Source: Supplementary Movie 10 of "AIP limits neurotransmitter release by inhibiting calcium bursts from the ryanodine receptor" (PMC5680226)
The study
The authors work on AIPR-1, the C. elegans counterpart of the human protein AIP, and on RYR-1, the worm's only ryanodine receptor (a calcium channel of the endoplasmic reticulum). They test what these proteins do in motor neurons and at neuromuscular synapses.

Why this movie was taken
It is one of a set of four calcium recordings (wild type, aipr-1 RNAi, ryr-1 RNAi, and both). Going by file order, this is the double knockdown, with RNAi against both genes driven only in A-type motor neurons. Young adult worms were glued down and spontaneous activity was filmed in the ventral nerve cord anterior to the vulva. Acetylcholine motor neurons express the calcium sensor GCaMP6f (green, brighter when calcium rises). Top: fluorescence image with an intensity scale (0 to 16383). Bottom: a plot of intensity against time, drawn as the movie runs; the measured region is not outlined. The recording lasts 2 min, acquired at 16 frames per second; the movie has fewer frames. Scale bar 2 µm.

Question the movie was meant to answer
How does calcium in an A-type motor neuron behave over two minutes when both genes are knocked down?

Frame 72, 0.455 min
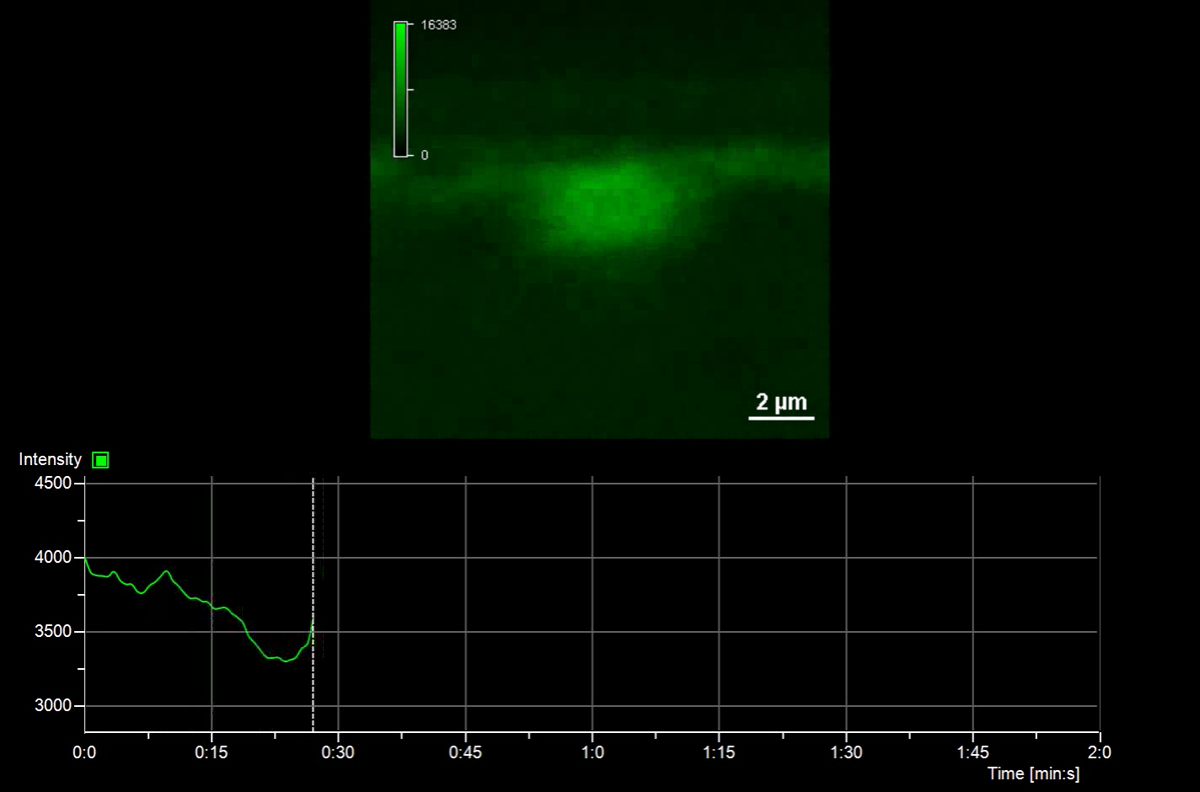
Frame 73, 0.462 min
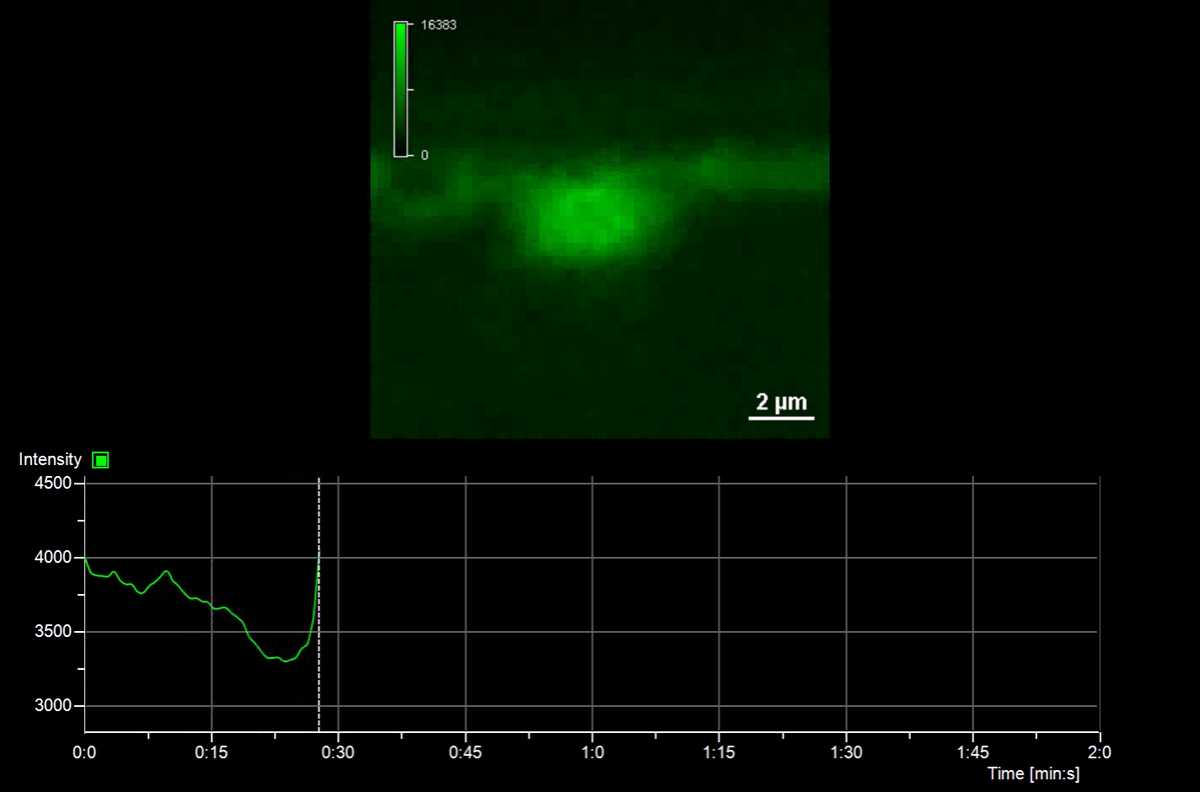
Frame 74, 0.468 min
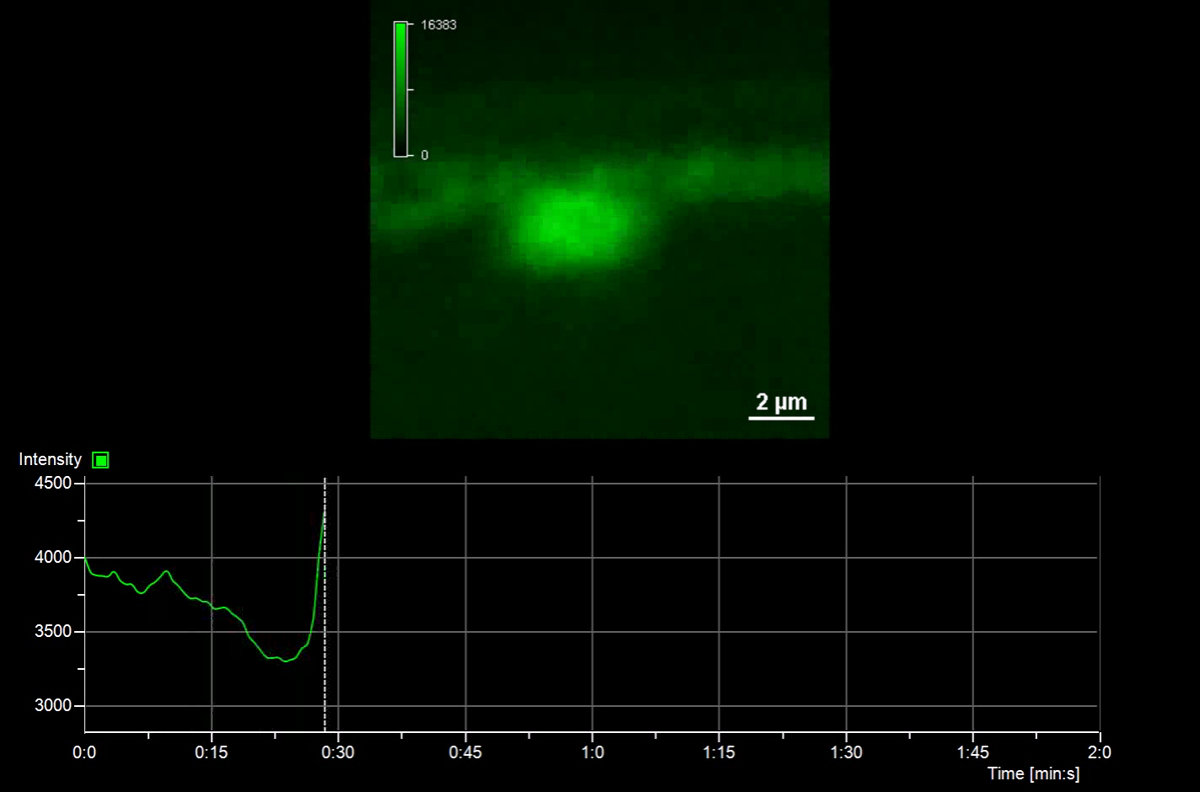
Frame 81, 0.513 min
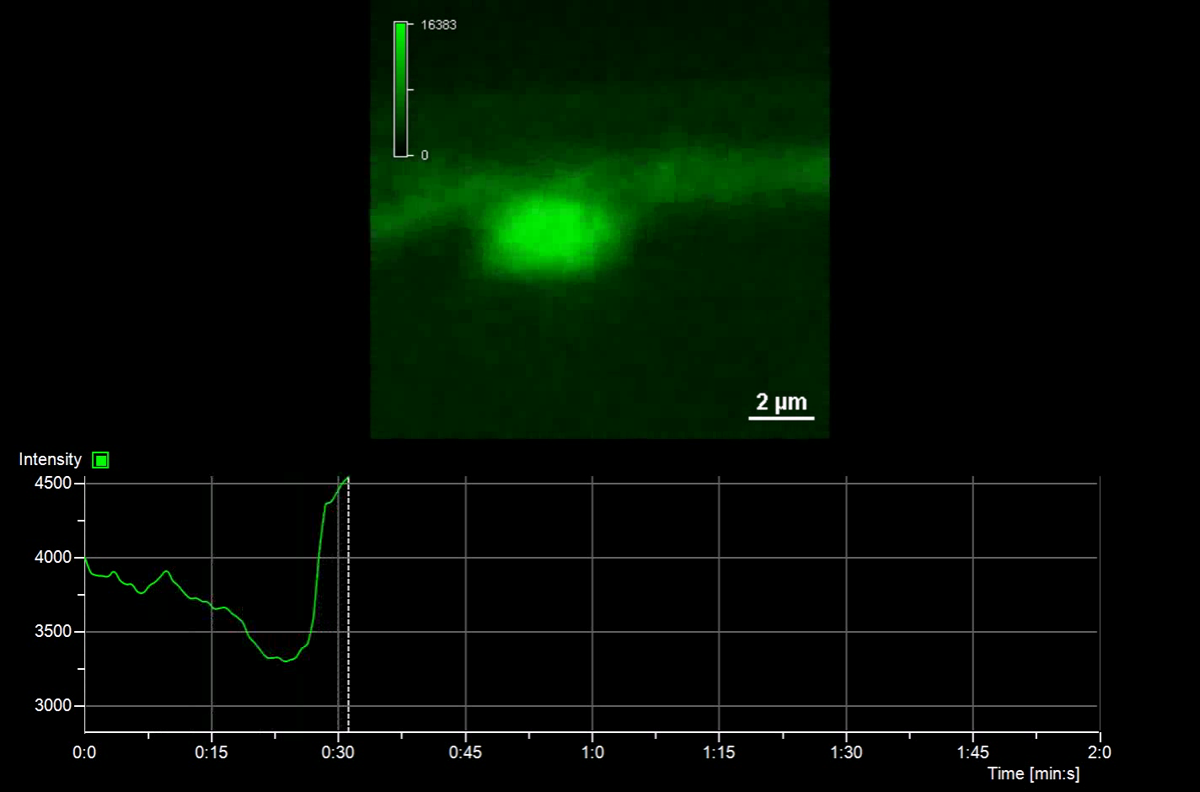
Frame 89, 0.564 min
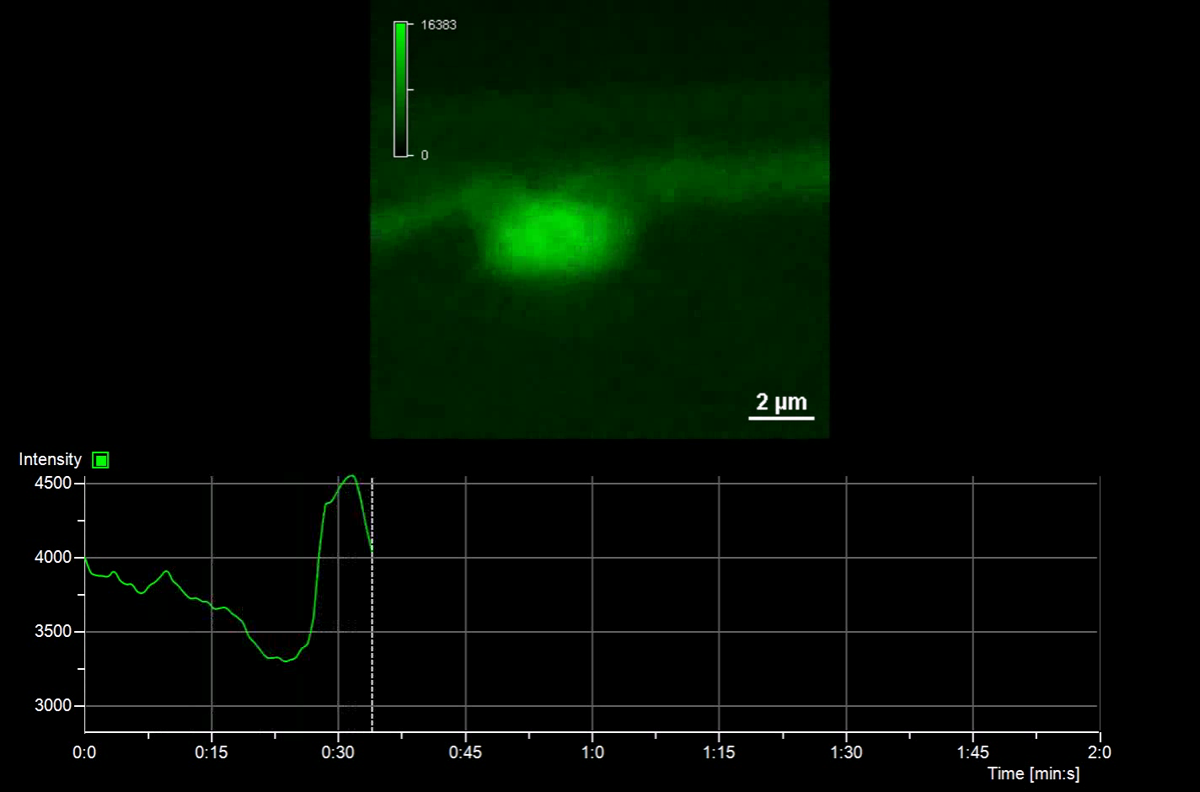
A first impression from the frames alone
GCaMP6f leads tissue movement at both ends of the transient, as if the neuron drives the local muscle. Seen: the signal begins climbing from about 3300 near 24-25 s, while the soma sits in nearly the same place at 0.397 and 0.455 min. The soma then slides back along the cord from 27 to 31 s. At the end, the signal falls from about 4550 to 4050 (31.5-34 s) while the soma stays almost still between 0.513 and 0.564 min, and it slides away only afterwards, by 0.622 min. So the signal turns up, and later down, about 2-3 s before the tissue does. Established: A-type neurons excite body-wall muscle, and muscle tension follows motor neuron activity. Inference: this order fits a residual burst driving contraction and then relaxation better than a pure focus or fixed-region artefact, which should change in step with movement. It would mean that neuromuscular output survives the double knockdown. The notes treat the link between movement and signal as undirected; the loop gives it a possible direction.

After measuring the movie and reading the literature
Worm neuron's calcium only slightly leads tissue movement
In one worm with two genes knocked down, the single large calcium pulse of a motor neuron came with a roughly 2-micrometre tissue shift; about a fifth of the rise came before the main slip, but a tiny movement began at the same time, and the order did not repeat in three sister movies, so nothing shows that this neuron drives the muscle.

The tests that would show direction cannot be run here: a calcium-insensitive red reference, muscle calcium, raw 16 Hz frames, or a paralysed worm. The one available test, repetition in sister movies, came out against a fixed signal-first order. What remains is 1 event in 1 cell.

The first reader saw a motor neuron brighten before its tissue moved and dim before it slid back, and inferred that the neuron drives local muscle. I tracked the soma and measured brightness inside a moving region.

The calcium transient is probably real. It survives tracking. A comparable opposite slip at about 19 s changed wide-window fluorescence by 5%, whereas the forward slip at about 27.5 s came with a 36% gain. That control is a single slip, made while the signal was already falling. Neurites beside the soma brightened too, partly in step with the slip, so focus may contribute; a third strand changed with position alone.

The timing is only partly as described. Images refresh about every 0.65 s. About one fifth of the rise precedes the main slip, over some 2-3 s; about half coincides with it. The soma is not still beforehand: it steps by about 0.08 um at 24.6 s, as the signal begins to climb, in the opposite direction to the coming slip. At the end the signal does fall for 1-2 s while position holds, which favours the reader. Slow mechanical relaxation would also give this (inference).

The order does not repeat. Among 15 rises in three sister movies, the signal came first in 5, movement first in 7, and 3 were unresolved. Wild type favours signal-first in 4 of 6, and x follows intensity there by 3 s, though movement speed precedes intensity change by another measure. In ryr-1 RNAi, a 2.1 um slip precedes the main rise by 3-4 s.

My preferred reading, shared drive to neuron and muscle in a partly glued worm, is an inference. A-type calcium is known to match the activation of muscle targets and to correlate with movement (PMC5780044); bursts in VA5 are concurrent with muscle calcium transients (PMC5364397); and A neurons are mechanosensitive (PMC10374624), so movement could also excite them.

The source paper plots the transient (Fig. 5a), not the movement. It already shows reduced but persisting transmission and thrashing in the aipr-1 ryr-1 double mutant. The claimed consequence is therefore known for the mutant, and the claimed direction is not established.

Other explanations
(1) This neuron's burst drives local contraction, then relaxation (~15%). For: a fifth of the rise precedes the slip; the fall precedes the return; wild type is signal-first in 4 of 6 rises. Against: micro-movement at the same onset; movement first in the large Movie 9 event and in 4 of 6 rises in Movie 8; cell type (dorsal DA or ventral VA) and the driven muscle are not identified. Order alone, even if solid, could not separate it from shared drive.
(2) Movement/focus artefact makes the transient (~10%). For: about half of the rise coincides with the slip; soma area and sharpness change with it; the upper strand is position-sensitive. Against: the opposite slip changed flux by only 5%, and intensity rises before the slip and falls while position holds.
(3) Movement excites the neuron by stretch (~15%). For: A neurons are mechanosensitive (PMC10374624); movement first in 7 of 15 rises in the other movies. Against: four of four listed movements of 1.3-3.2 um in Movie 8 from 79 to 100 s came with at most 10% intensity change, all decreases.
(4) Plot smoothing or cursor offset: rejected as the main cause because the small lead is present in tracked pixels; sampling limits its size.

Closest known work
Nearest: PMC5780044 (opened, passages). A-type motor neurons are oscillators for backward movement; their calcium phases match the activation pattern of their muscle targets, and speed of calcium change correlates with reversal velocity measured by soma displacement. Same: A-neuron calcium tied to movement. Different: no aipr-1/ryr-1 knockdown, and ablation controls. Left as new: only the single-event order in this knockdown, which is unproven.
PMC5680226 (opened; source): same recording, and residual release and thrashing in the double mutant; no comparison of movement with signal.
PMC5364397 (opened, passages): current bursts in VA5 are concurrent with current bursts and calcium transients in adjacent muscle; electrical recording in a dissected worm.
PMC10374624 (opened, passages): A and B motor neurons are mechanosensitive, the opposite direction of cause.
PMC8966088 (listing only): A neurons drive rhythmic currents in muscle.
PMC3683072: not available.

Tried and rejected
Fixed-region and photobleaching explanations. Pure focus/motion explanation (reverse slip at 19 s; one slip, confounded by an already falling signal). Lagged correlation over all movies: not decisive, signs and lags differ by movie; main-movie y lags at the window edge are meaningless. |dI| versus speed: main movie r = 0.74 at 0.64 s lag versus 0.72 at zero, above a circular-shift 95% null of 0.56 but carried by two slips; wild type best lag -1.28 s (speed first; r = 0.53, null 0.23); aipr-1 RNAi 0.32 against a null of 0.35 (not significant). Wild type thus gives opposite answers by two measures (x follows intensity; speed precedes intensity change). Onset table: the 'first move' column is contaminated by its window edge and was not used. Registration shifts at the search limit after the slip were not used. A check output was truncated before the Movie 9 event list, so Movie 9 rests on its frame table and on a check.

